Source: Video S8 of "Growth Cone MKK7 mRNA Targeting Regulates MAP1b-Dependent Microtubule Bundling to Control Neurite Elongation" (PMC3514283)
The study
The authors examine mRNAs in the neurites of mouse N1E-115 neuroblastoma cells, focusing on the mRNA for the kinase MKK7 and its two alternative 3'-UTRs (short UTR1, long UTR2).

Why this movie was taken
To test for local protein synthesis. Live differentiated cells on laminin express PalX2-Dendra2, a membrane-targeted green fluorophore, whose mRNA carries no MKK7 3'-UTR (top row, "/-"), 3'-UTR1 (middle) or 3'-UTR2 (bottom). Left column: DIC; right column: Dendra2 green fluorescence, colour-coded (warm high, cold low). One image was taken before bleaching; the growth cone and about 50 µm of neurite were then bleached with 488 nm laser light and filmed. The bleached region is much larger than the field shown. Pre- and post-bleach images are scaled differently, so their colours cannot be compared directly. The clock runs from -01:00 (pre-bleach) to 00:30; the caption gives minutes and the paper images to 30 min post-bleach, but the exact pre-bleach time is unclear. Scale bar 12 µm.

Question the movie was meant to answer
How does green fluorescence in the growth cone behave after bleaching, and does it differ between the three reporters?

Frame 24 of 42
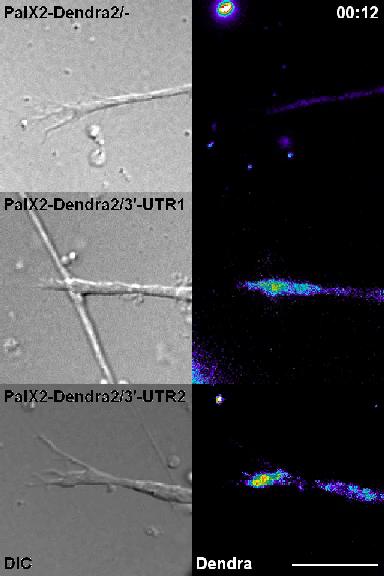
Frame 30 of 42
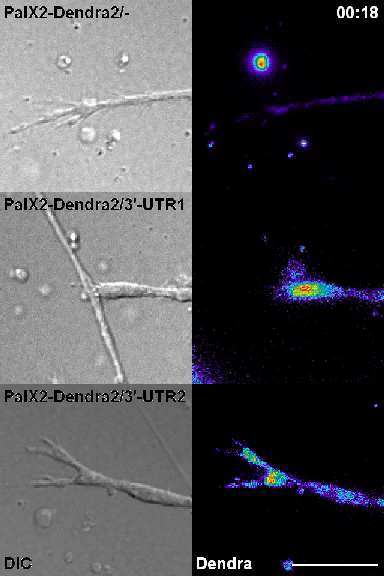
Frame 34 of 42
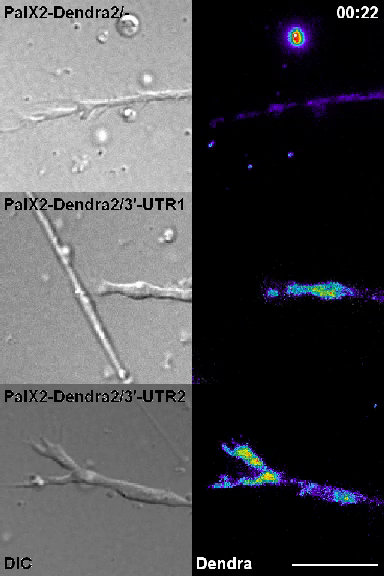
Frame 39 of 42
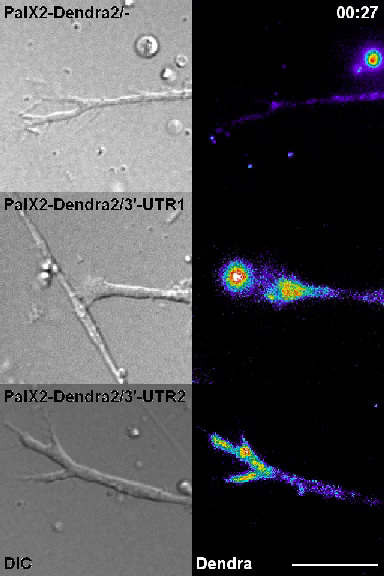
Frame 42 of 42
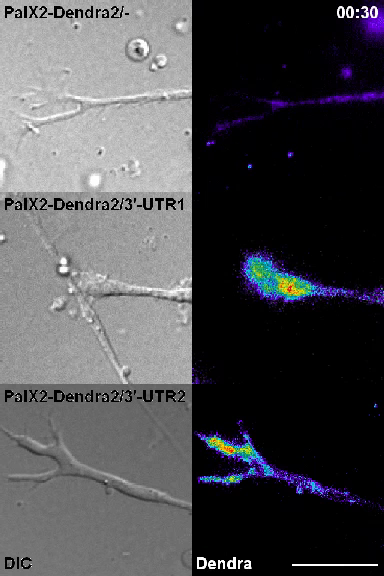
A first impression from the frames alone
A growth cone tugs a neighbouring neurite, releases it, and returns as a broad fan to the same place. The UTR1 tip becomes short and blunt and kinks the crossing neurite toward its own soma by 00:17 to 00:19. It then separates, the neighbour straightens, and a small Dendra2 patch remains near the old contact. From 00:25 the cone broadens into a fan that meets the neighbour close to this patch. The displacement shows that the contact bears force. A residual adhesive tether guiding the return is inference. It suggests a mechanical cycle of attachment, load, release and re-engagement that also moves reporter-bearing membrane.

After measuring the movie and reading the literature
A nerve-cell tip drags a neighbouring fibre
In this one event, a growing nerve tip touching a neighbouring nerve fibre appears to help haul it sideways by about 7 micrometres over 18 minutes; when the tip lets go the fibre moves partly back, and the tip then grows out again to about the same spot on the dish.

What is missing comes first: this is one event in one cell, with no force measurement, no perturbation, no view of the neighbour's ends and no second contact in the three other movies opened.

A UTR1-reporter growth cone meets another neurite lying across its path. The first reader saw the cone kink this neighbour, let go and return as a fan. The sequence is real, but its proportions and the role of the green patch need correcting.

The glass does not move. The neighbour does. Fits to its two legs show the contact point travelling 7.0 µm toward the cone's own shaft during the first 18 minutes, not only at 17-19 minutes: 0.41 µm/min, a four-minute pause, then 0.84 µm/min while the cone shortens. Most is sideways translation of the whole visible neurite; the local kink is only 0.7 µm deep. Yet it behaves as a pull should: the angle rises from 2° to 9° (peak 11°) and falls to under 2° after release, with single-frame exceptions at 22 and 35, while the same measure away from the contact stays near zero. After separation the contact moves back 1.5 µm in four minutes and 3 µm in nine. Neighbour and cone velocities correlate (r = 0.63).

Several measurements cut the other way. The first 4.5 µm occurred while the cone's centroid was still. Within sub-periods the correlation is not significant at the 5% level for 16-31 or 32-39. Only 43% of the displacement returns, mostly in the upper leg. So a force-bearing contact is likely; that the cone caused the whole movement is about even.

The patch is probably not a tether on the neighbour. It shifts at most about 0.8 µm while the neighbour moves about 2.5 µm across it. But it is separately resolved in only four frames, and there it moves the same way at half the distance. A filopodial foot mainly on the substrate fits best; fluorescent debris remains possible. Re-extension starts at 21-23 minutes along the cone's own axis, so return to the same place needs no memory. From 27 minutes floating debris enlarges the green fan. A bleach-light effect cannot be excluded.

Figure 6A shows this cell but not the sequence; S12 shows only unbleached cones, and the passages read do not mention the neighbour. Growth-cone pulling is long established. The nearest paper opened describes retraction remnants and regrowth in a similar line; protrusions pulling nearby axons are known in explants; the likely closest study could not be opened. This is a well-recorded single example of a known behaviour.

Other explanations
1. Neighbour moved by its own soma or tip outside the field, the cone passively following. For: near-equal shift of both legs; cone centroid still during the first 4.5 µm; incomplete, uneven return. Against: kink pointing at the contact, reversal at separation, last step timed with cone retraction. About 20% as sole cause; a contribution is quite possible.
2. Stage drift. Excluded by fixed specks.
3. Patch is fluorescent debris. For: debris in this movie is often fluorescent and a small bead sits at the site in DIC. Against: patch brightens as the cone re-extends and merges with it. About 30%.
4. Adhesive tether on the neighbour guiding return. For: patch moves partly with the neighbour in frames 31-34. Against: the neighbour crosses from one side of it to the other. About 15%.
5. Contraction caused by the 488 nm bleach. Bleaching fell between frames 1 and 12; no unbleached cone with a contact exists to test it. About 20% as a contributor.
6. Fan pushing the neighbour away at frames 36-39 (1.6 µm) rather than elastic recoil. Cannot be separated.

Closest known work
Nearest paper opened: PMC3705140 (passages), NG108-15 neuroblastoma cones: pull retraction leaves substrate-bound retraction fibres, and re-growth along such remnants is listed among known fates. Same: contraction, remnant, regrowth. Differs: no neighbouring neurite. Left as new: only that the cycle happens on a neighbouring neurite that shifts and partly returns, in 1 event.
PMC5478281, opened (passages): axon shaft zippering set by adhesion against tension; lateral protrusions attach to nearby axons and pull on them. Differs: shafts, not a growth cone.
PMC6275320, opened (passages): single chick filopodia pull with about 1 nN, citing Heidemann 1990.
PMC4584967 and PMC4493769, opened (passages): reviews; growth cones generate traction force (Lamoureux 1989; Heidemann 1990).
Not opened: Heidemann, Lamoureux & Buxbaum 1990, 'Growth cone behavior and production of traction force' (PMC2116337), not in the open collection. From memory, a lead only: chick sensory growth cones displaced neighbouring neurites and glass fibres, mainly by filopodial contraction. If so, it covers the tow itself.

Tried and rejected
A first ridge tracer (numbers) jumped onto beads in frames 12-15 and was replaced by straight-line leg fits. The cone centroid is corrupted by debris at frame 29 and too dim before 15; frame 29 was interpolated and steps before 16 dropped. The correlation block in a check crashed and was redone in a check. DIC texture in the gap did not mark separation cleanly. Colours were decoded with an approximate colour map, so intensities are ordinal only. Not done: a shuffled null for the velocity correlation.

